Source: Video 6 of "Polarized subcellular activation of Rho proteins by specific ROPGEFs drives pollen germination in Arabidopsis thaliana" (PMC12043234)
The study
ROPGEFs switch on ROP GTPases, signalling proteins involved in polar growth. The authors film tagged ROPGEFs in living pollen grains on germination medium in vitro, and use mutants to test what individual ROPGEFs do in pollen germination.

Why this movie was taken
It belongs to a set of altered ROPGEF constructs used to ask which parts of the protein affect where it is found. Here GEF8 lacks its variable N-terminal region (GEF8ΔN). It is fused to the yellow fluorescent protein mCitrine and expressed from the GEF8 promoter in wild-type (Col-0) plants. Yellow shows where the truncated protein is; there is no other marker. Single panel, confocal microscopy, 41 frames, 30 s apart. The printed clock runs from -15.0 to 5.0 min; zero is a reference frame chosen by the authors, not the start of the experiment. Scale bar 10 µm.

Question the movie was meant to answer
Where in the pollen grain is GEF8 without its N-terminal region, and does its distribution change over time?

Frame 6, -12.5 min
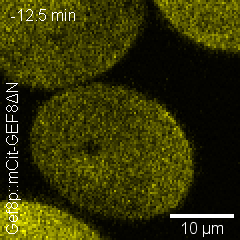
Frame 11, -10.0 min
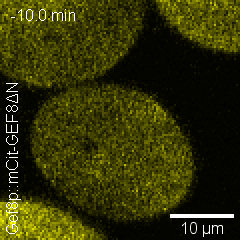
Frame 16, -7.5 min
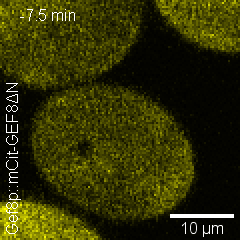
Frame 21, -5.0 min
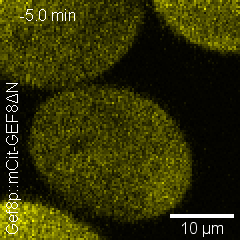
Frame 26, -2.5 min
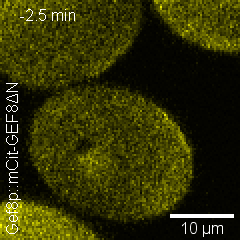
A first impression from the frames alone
The cortical site wanders and returns within one sector, including the future germination site minutes in advance. Seen: edge enrichment at the grain end at -14 to -13.5 min, on the shoulder at -12.5 to -10.5 min, no clear strip afterwards apart from a weak edge at the end near -6.5 min, then the shoulder again at -3 min and back toward the end by -1 min. Visits stay on one side of the grain, and the bulge forms there. Inference: a mobile, perhaps excitable ROP/GEF site may search a sector that is already biased (by wall, aperture or a landmark), so the site has a memory that outlasts visible GEF8ΔN. Wandering polarity patches are known for yeast Cdc42. Four episodes at most are too few to claim a period.

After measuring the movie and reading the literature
Polarity patch roams before the pollen tube emerges
In one filmed Arabidopsis pollen grain, a patch of the truncated signalling protein GEF8ΔN appears, fades and reappears at different spots on one side before the tube emerges between them; the source paper already reports this kind of sideways shifting for the full-length proteins.

What could not be tested comes first: there is one GEF8ΔN grain, one optical plane, no membrane marker, and my intended negative control (GEF8ΔC) could not be measured. 'Memory' and 'excitability' are therefore untested ideas.

Pollen of Arabidopsis must choose one place on its surface from which to push out a tube. Here the truncated activator GEF8ΔN marks candidate places as a thin bright strip at the edge. I asked whether the strip really moves, and whether that is new.

It moves, in three firm episodes. The strip sits at the right-hand end of the grain at -14 to -13.5 min, is missing for one frame, appears on the upper shoulder at -12.5 min and slides from 35° to 50° by -10.5 min. It then disappears. A visit to the end at -6.5 min does not exceed what the rest of the rim shows by chance. The strip returns strongly at -3 min near 31° and lies at 16-27° until the grain bulges. The bulge is centred at about 24°, between extremes about 13 µm apart. The first reader's sequence is right, but the early shoulder strip is to one side of the germination site, which is touched only weakly in the first two frames. Axis, internal landmark and outline area are steady, so rotation is not the cause. Against a strict single sector, lower thresholds also pick up spots on the opposite rim.

One of five other movies clearly repeats it: GEF9ΔN slides from about 75° to 12°, fades, restarts near 70° and slides again, more weakly. Full-length GEF8 is only suggestive in my measure; full-length GEF9 shows a shift without return.

The best explanation is an intermittent ROPGEF domain that shifts near the future germination site. Some gaps could be the domain leaving the section, and the change across the empty frame could be a new patch.

The source paper already has the main point. It states that GEF8, GEF9 and GEF11 accumulations shift laterally in about half of grains, within 5-10 µm of the site centre, drift to their destination, vanish and reappear, and its GEF8 perimeter kymograph shows an out-and-back course. For GEF8ΔN it reports presence and strength. Searching polarity patches are well described in mating yeast. What is left is small: in these two truncated-protein grains mobility survives loss of the N-terminus. 3D perimeter kymographs of many ΔN grains would settle it.

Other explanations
1. A fixed or broad 3D domain moving in and out of the optical section: about 10%. For: single plane, 1 Airy unit pinhole. Against: stable outline area and hole position, progressive in-plane drift, a similar track in GEF9ΔN. It may still explain some gaps.
2. Grain rotation or registration error: about 2%. Stacks were registered for drift, but axis and hole do not move by the tens of degrees required.
3. Noise: under 2% for the episodes taken as a whole at f3, f6-10 and f25-26; about 40% for f18 alone.
4. Cytoplasm pressing on the rim: about 3%. The right-hand interior is brighter throughout, but strips exceed the adjacent interior, and f19-23 have bright cytoplasm with no strip.
5. Separate nucleations in a permissive zone rather than one moving patch: about 35%, as a sub-version of the best explanation. The jump across f5 favours it; the f6-10 drift opposes it for that episode.

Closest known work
PMC12043234 (source, opened): nearest. Same lateral shifting, transient and biphasic, in full-length GEF8/9/11, with an out-and-back course visible in Fig 1B. Left as new: one GEF8ΔN grain (and one GEF9ΔN grain) with the same behaviour, not described in words. PMC4404733 (opened in passages): Arabidopsis pollen germination in vitro, vesicle and actin polarisation before the bulge; passages read describe no wandering site. PMC10569529 (opened in passages): in mating yeast, Cdc42 clusters appear, disappear and relocate erratically before stabilising; same kind of behaviour, different organism and cue. PMC6070293 (abstract only): exploratory Ras1/Cdc42 patch in mating fission yeast. Two searches for fission-yeast spore outgrowth found no matching paper.

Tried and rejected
First watershed segmentation included the scale bar, giving a false permanent bright sector at about -25°. GEF8ΔC as quantitative negative: drifting fit, touching neighbours, hits all around the rim. CRIB4 kymograph: bad ellipse fit. Arc lengths printed in a check used a wrong bar length, corrected with a check. Full-length GEF8 downgraded from a repeat to suggestive after re-reading its scores. No period claimed. Memory and excitability cannot be tested with one channel.

